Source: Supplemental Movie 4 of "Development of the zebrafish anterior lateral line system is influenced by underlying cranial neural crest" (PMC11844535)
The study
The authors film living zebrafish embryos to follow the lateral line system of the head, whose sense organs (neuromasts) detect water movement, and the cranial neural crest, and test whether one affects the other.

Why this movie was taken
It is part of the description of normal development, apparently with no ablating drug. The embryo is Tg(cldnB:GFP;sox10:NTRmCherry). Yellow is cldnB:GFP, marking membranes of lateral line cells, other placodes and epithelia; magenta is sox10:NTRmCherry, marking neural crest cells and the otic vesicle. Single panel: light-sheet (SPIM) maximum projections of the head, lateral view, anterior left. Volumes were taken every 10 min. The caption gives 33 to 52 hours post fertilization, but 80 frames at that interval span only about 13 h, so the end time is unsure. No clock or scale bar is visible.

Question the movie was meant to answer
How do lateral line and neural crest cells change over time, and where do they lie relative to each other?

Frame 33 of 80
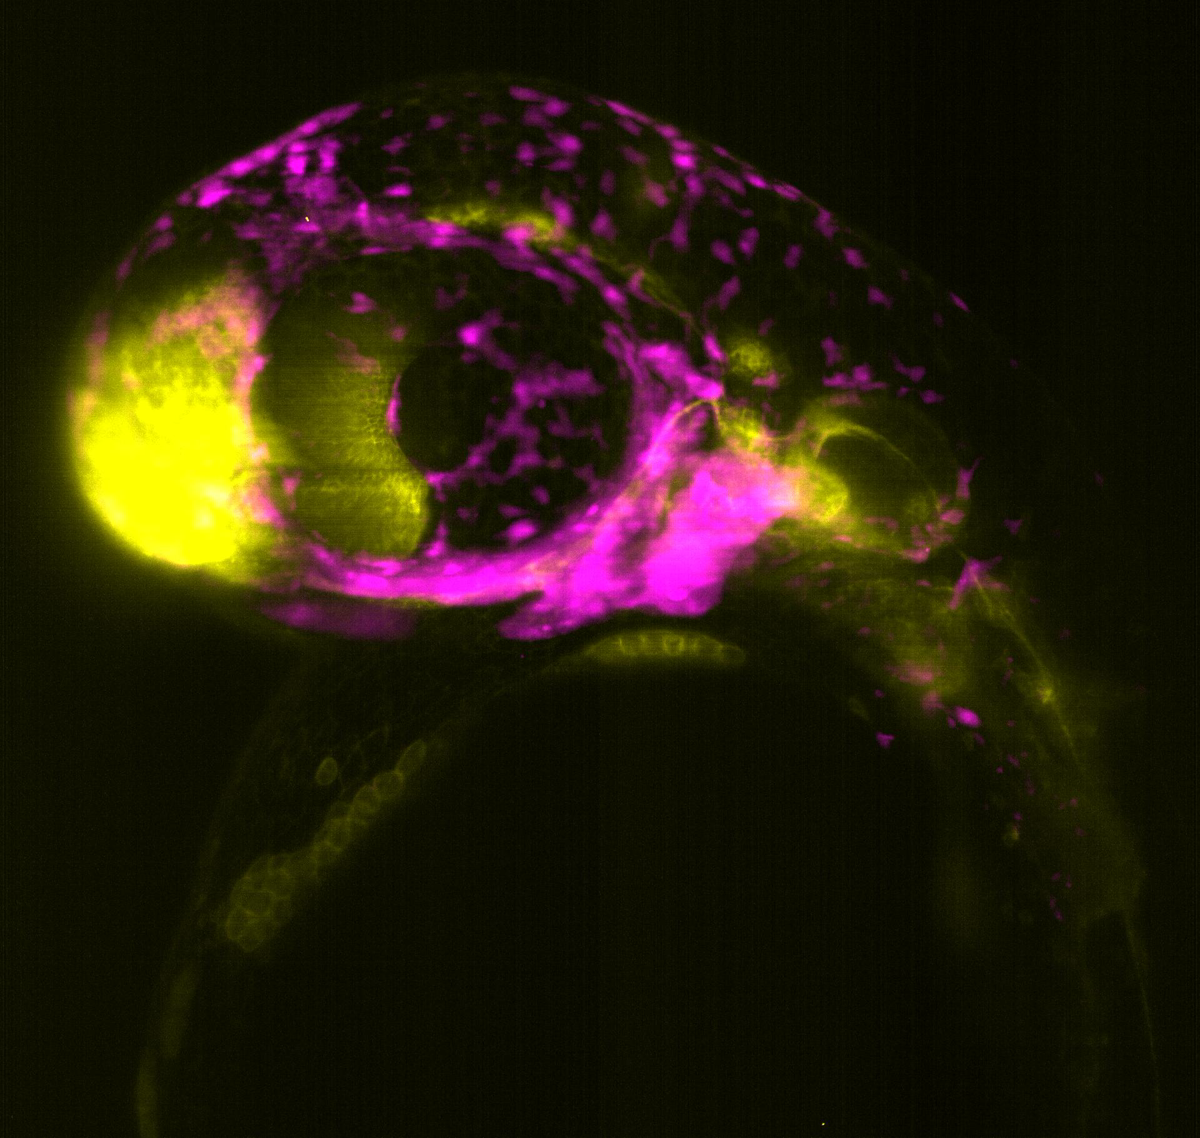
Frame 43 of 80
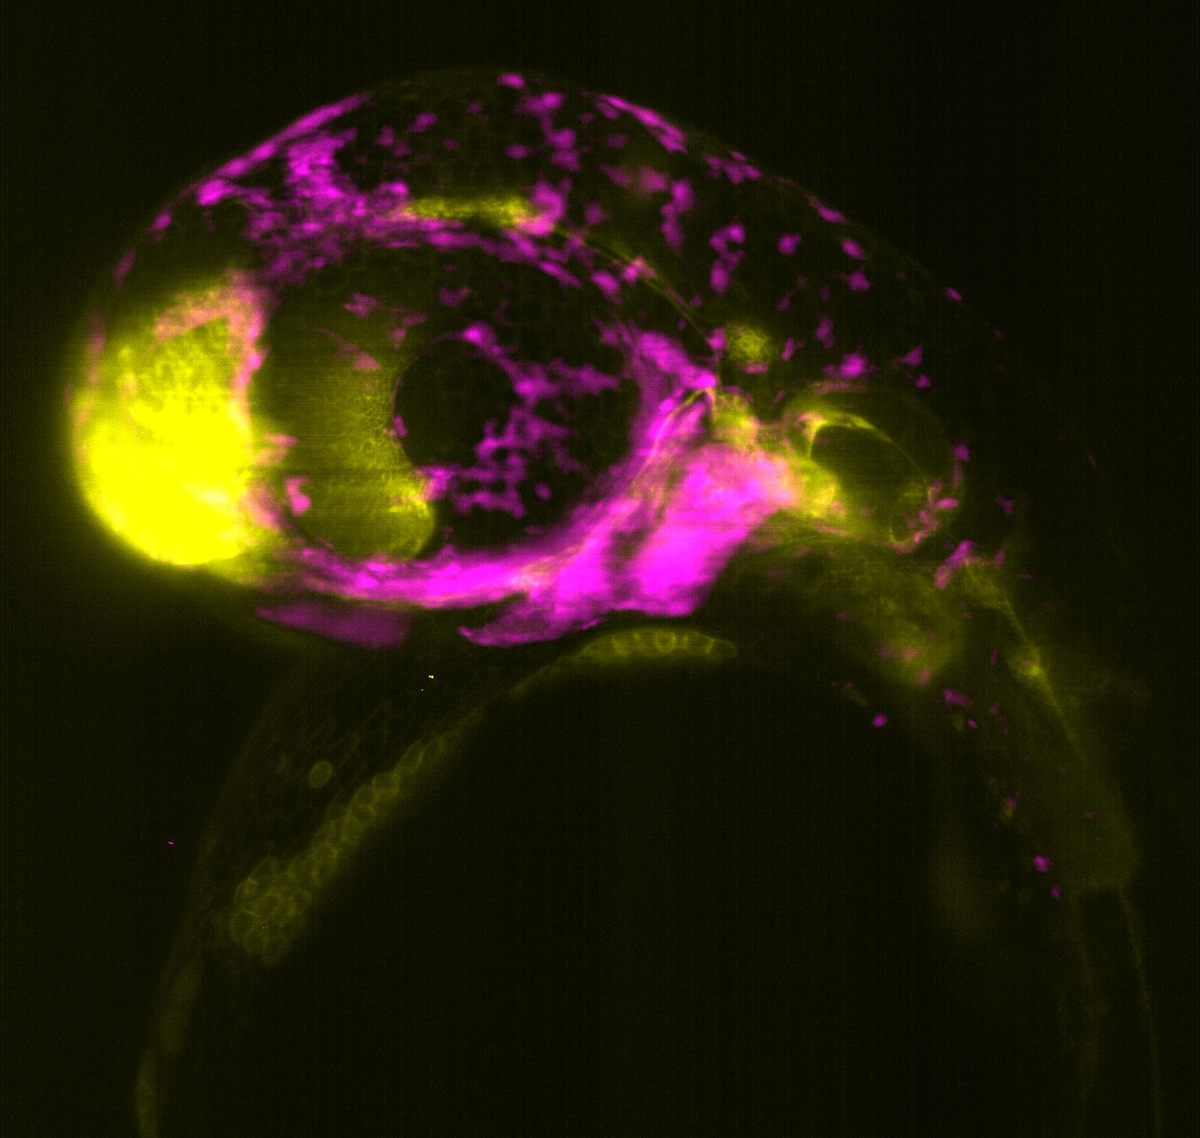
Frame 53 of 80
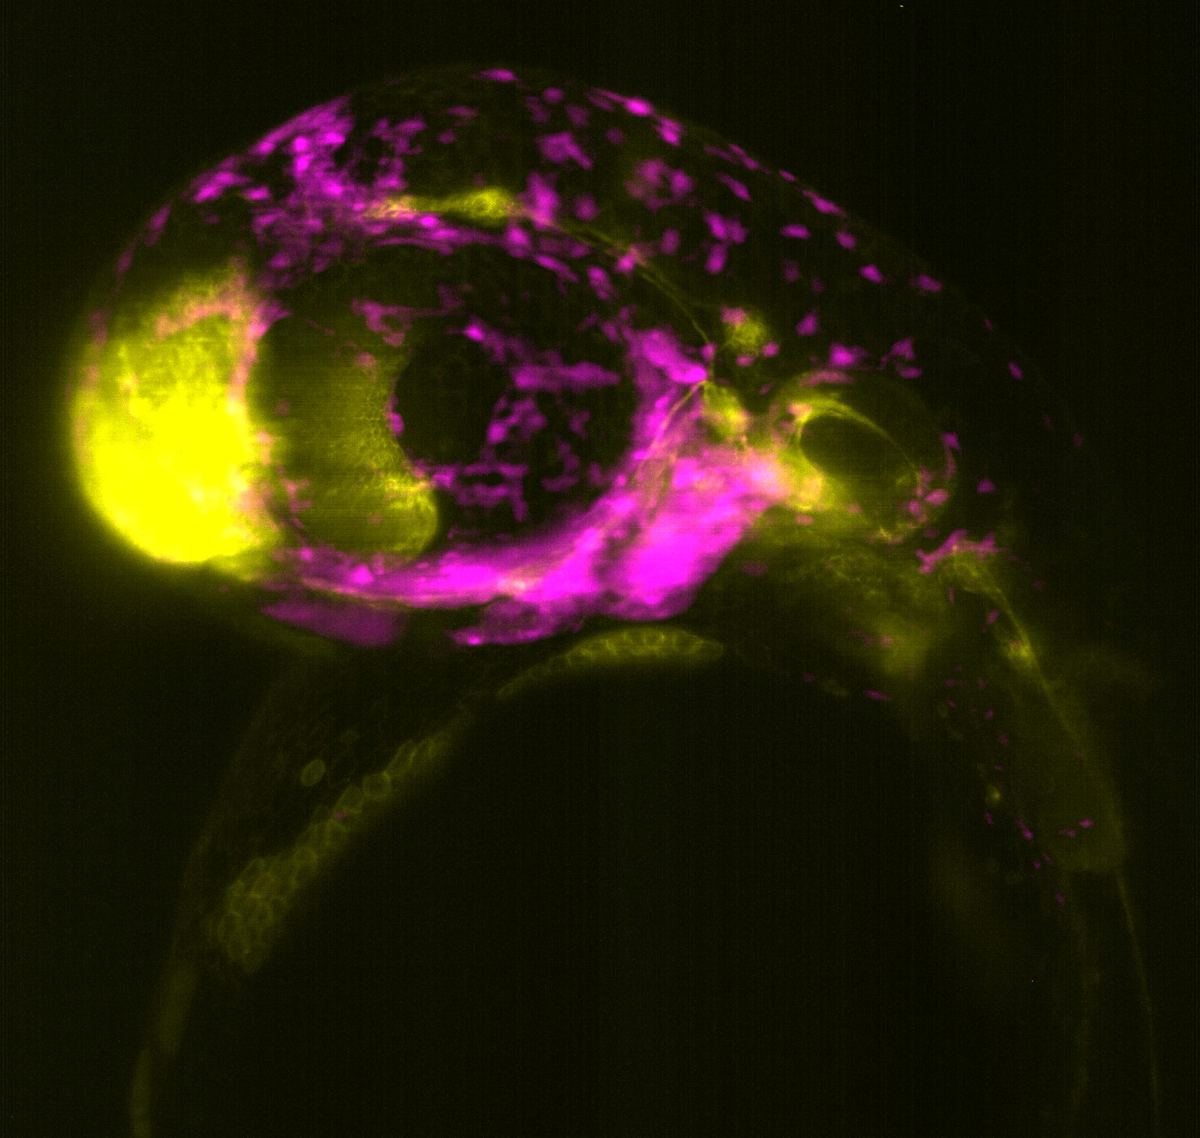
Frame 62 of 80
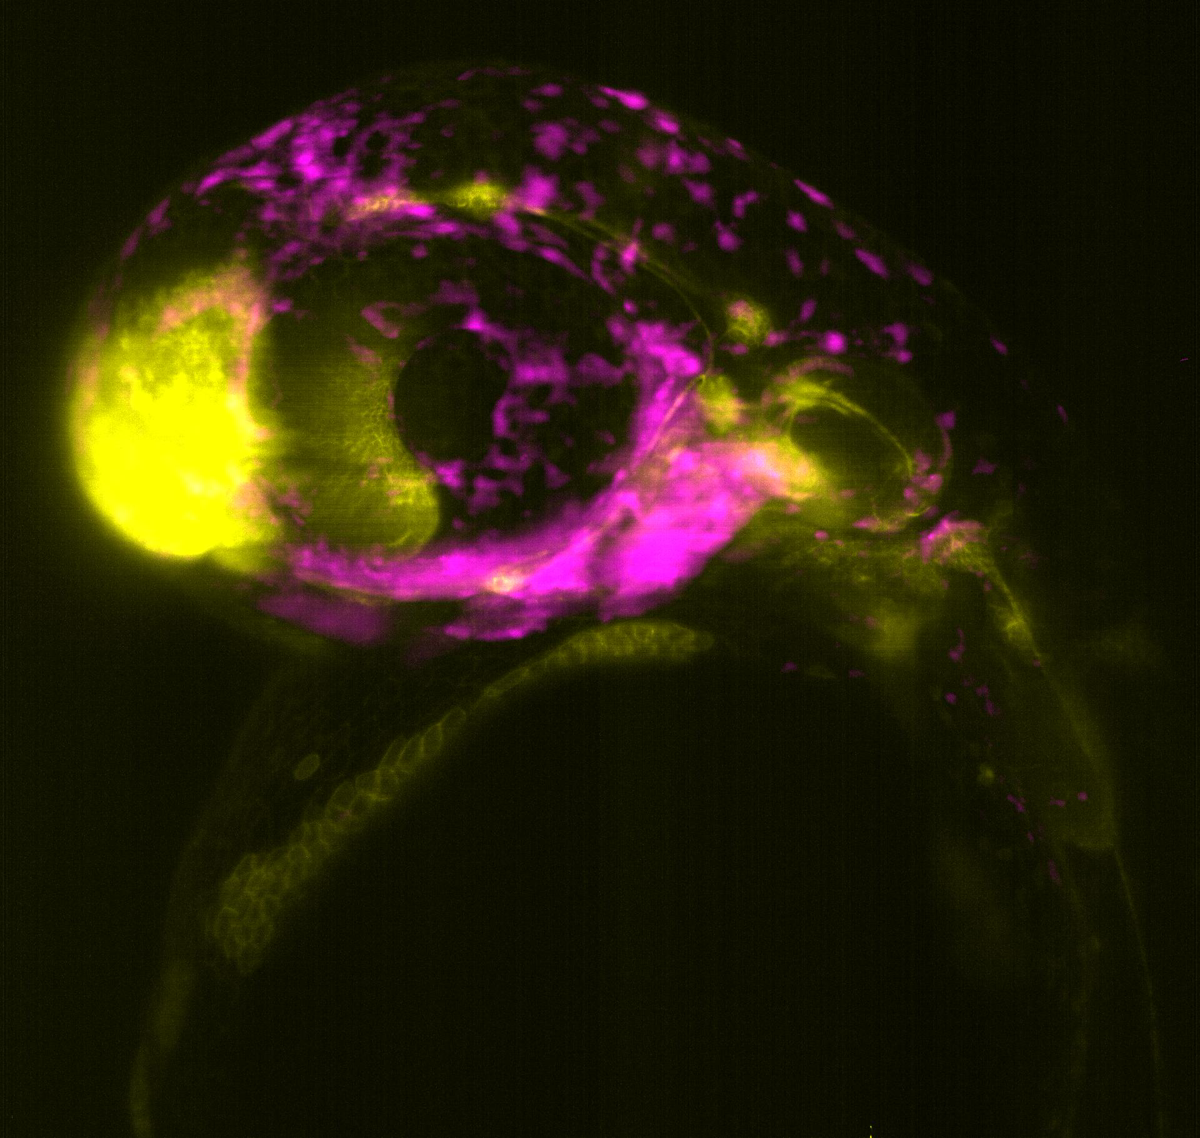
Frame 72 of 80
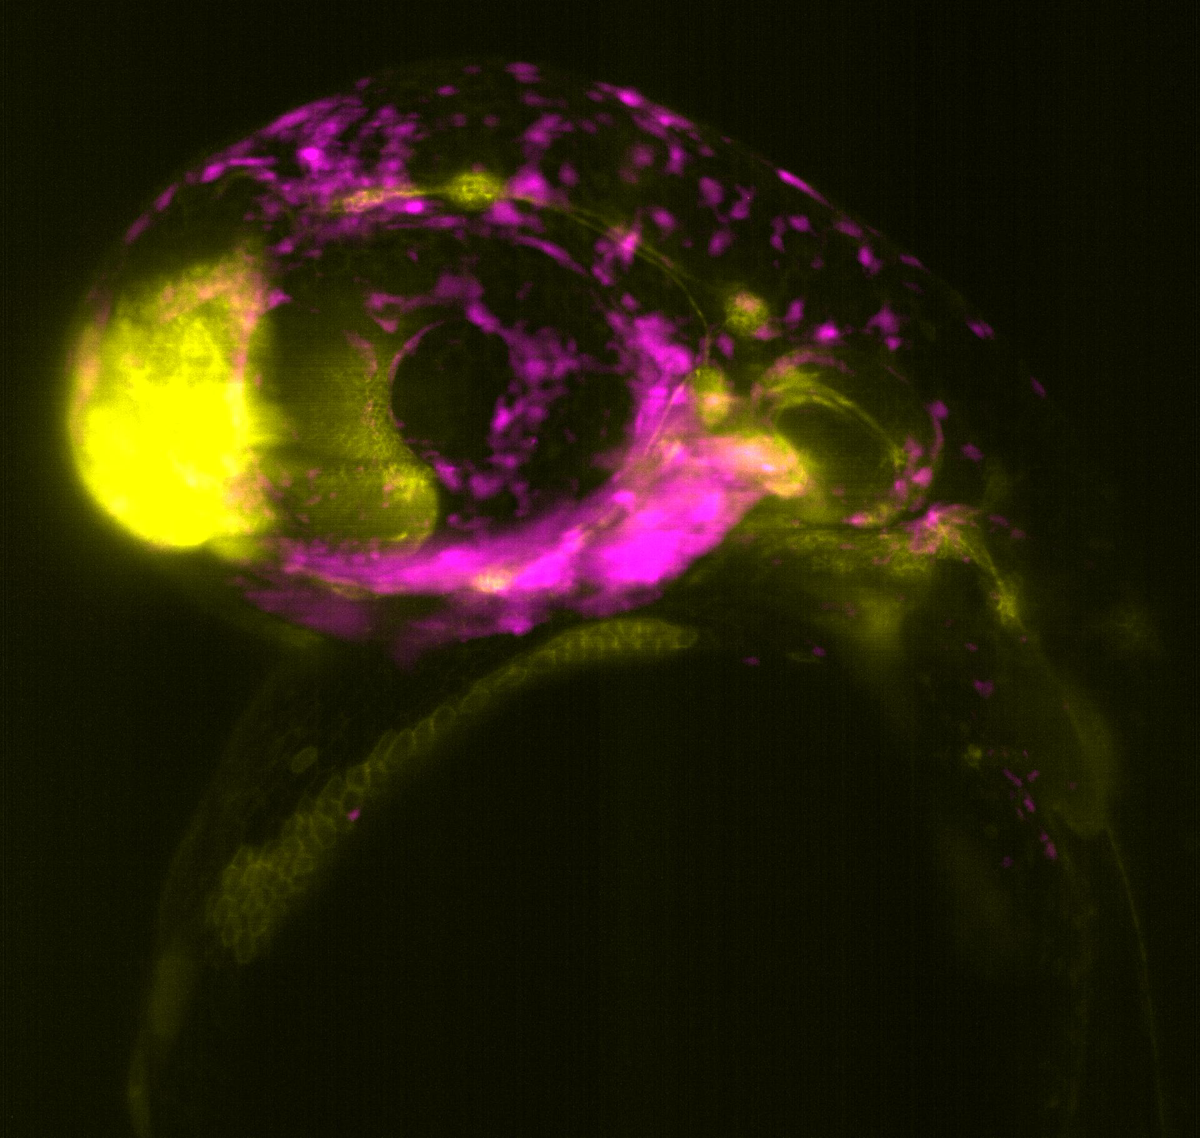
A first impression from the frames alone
A crest group stays against the rear of the primordium and shifts forward with it. From about frame 28 a conspicuous sox10:NTRmCherry group borders the trailing edge of the primordium in nearly every sampled view. Between frames 32 and 72 it moves forward by very roughly a tenth of the eye's width, while the round cluster near the ear hardly shifts along the same axis, so simple head drift does not explain it. Both stop late. Crest and placode cells in other systems show chase-and-run behaviour, so following, pushing or adhesion are possible. The same cells may also be glia on the nerve, or the position may be refilled by different cells.

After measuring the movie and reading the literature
Sense organ outruns crest cells behind it
In one zebrafish embryo a small clump of neural crest cells does sit behind a newly forming sense organ above the eye, but the organ at first slides forward much faster and leaves the clump behind, which agrees with the authors' own statement that crest cells neither tow nor chase it.

The deciding tests cannot be run here: no crest nuclei, no depth, no glial or pigment marker, no second untreated embryo with labelled crest, and no ablation of this group alone. What follows concerns one group in one embryo.

The first reader saw neural crest cells behind the advancing supraorbital primordium and suggested that the two move together. The group is real. What lies in front of it is the forming SO2 neuromast. A crest object sits behind SO2 from about frame 28 to the end; it is not bleed-through and in all 12 sampled frames from 36 on is the brightest crest along the supraorbital nerve. It is a crescent round the organ's rear at frames 36-44, later a compact clump.

For most of the organ's journey the two do not travel together. Between frames 29 and 52 SO2 moves 68 pixels and the crest 17; their centres go from 2 to 55 pixels apart, and speeds are essentially uncorrelated. In frames 28-44, 0 of 15 reliably tracked crest cells kept even 70% of SO2's pace, and 4 of 5 that began ahead of it ended behind it; in frames 36-52 it was 0 of 14. My reading, at 0.7, is that SO2 slides past crest already in place and uncovers a few cells behind it.

Two results count against a simple version. In frames 52-72 the clump moves 14-22 pixels beside SO2's 16.5, and 0 of 6 tracked background cells moved as far, although a looser linking found neighbours moving up to 15. Late following or adhesion therefore stays possible (0.25). And in the crest-ablated embryo SO2 stays close to the otic neuromast; what extends over the eye is thin SOp and ectopic infraorbital tissue. Crest as a whole may thus be needed for SO2's advance, which the paper's Figs 5 and 8 already argue more broadly. Whether this group matters is untested.

Identity is open: Fig 2D'' shows both nerve-wrapping and sheet-like sox10 cells behind SO2, and Fig 3 shows Sox10 nuclei along the nerve.

The source paper already answers the main question: crest cells 'neither tow nor chase' the primordia, which migrate over them. It also notes that SO1 buds before SO2 has reached its final place. Co-migrating Schwann cells of the posterior line are the nearest other precedent. What remains is a small undescribed detail: a persistent clump with a fixed late spacing behind SO2. Interest is low.

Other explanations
1. Late adhesion, following or recoil (frames 52-72 only): 0.25. For: matched or larger crest movement, 0 of 6 background tracks as far, both stop near frame 70. Against: a gap is already open, no speed correlation over frames 28-72 (0.02-0.18), and another linking method found neighbours moving up to -15.

2. Chase-and-run or pushing through the main advance: 0.05. Predicts kept contact and coupled speed; offset instead grows by 53 px. The authors reject towing and chasing. Not cleanly excluded, since all-crest ablation leaves SO2 posterior.

3. Identity, nerve glia: 0.35 (compatible with the main explanation). For: lower crescent lies on the nerve; sox10 cells wrap the nerve in Fig 2D'' and Fig 3; posterior-line Schwann cells co-migrate. Against: bulk of the clump is dorsal to the nerve and rounded; another crest cell on the nerve barely moves (634 to 627 px, frames 34-72).

4. Identity, superficial pigment or dermal crest: 0.35. For: flat sox10 sheet dorsal to the nerve behind SO2 in Fig 2D''. No marker.

5. Head drift as sole cause: excluded in x; ear -4, eye +6 px.

6. Refilling by different cells: partly true in frames 36-40; afterwards one continuous object is tracked, but without nuclei division or exchange would be missed.

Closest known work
Nearest: PMC11844535 (opened; source). Same movie; rejects tow and chase and describes primordia migrating over crest already in place. Left as new: only the numbers for one clump behind SO2 and its fixed late spacing.
PMC3957165 (opened): Schwann cells co-migrate with posterior lateral line axons and primordium; trunk, identified glia. Here the cells are unidentified and co-movement is absent early, possible late.
PMC7012813 (opened): chase-and-run model of crest and placode after Theveneau 2013; the continuous chase it produces is not seen in frames 28-52.
PMC12824826 (opened): later anterior lateral line; no matching event in passages read.
PMC3170370 (abstract only): crest subpopulations in epibranchial ganglion assembly; different structure.

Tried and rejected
Withdrawn: my earlier claim that the ablated embryo shows crest is not needed; the tissue over the eye there is thin SOp and ectopic IO*, and SO2 stays posterior. Discarded: large-window group track before frame 37 and late parts of the 'crest rim' and 'crest behind' tracks, which jumped to neighbours. Phase correlation for eye drift gave exactly zero in x, probably locked to a fixed stripe pattern; replaced by template matching. Only 17-25 of 56-63 blobs linked; a check uses closed tracks instead (15/25, 14/19, 6/13). File numbers do not match captions. No repeated frames.

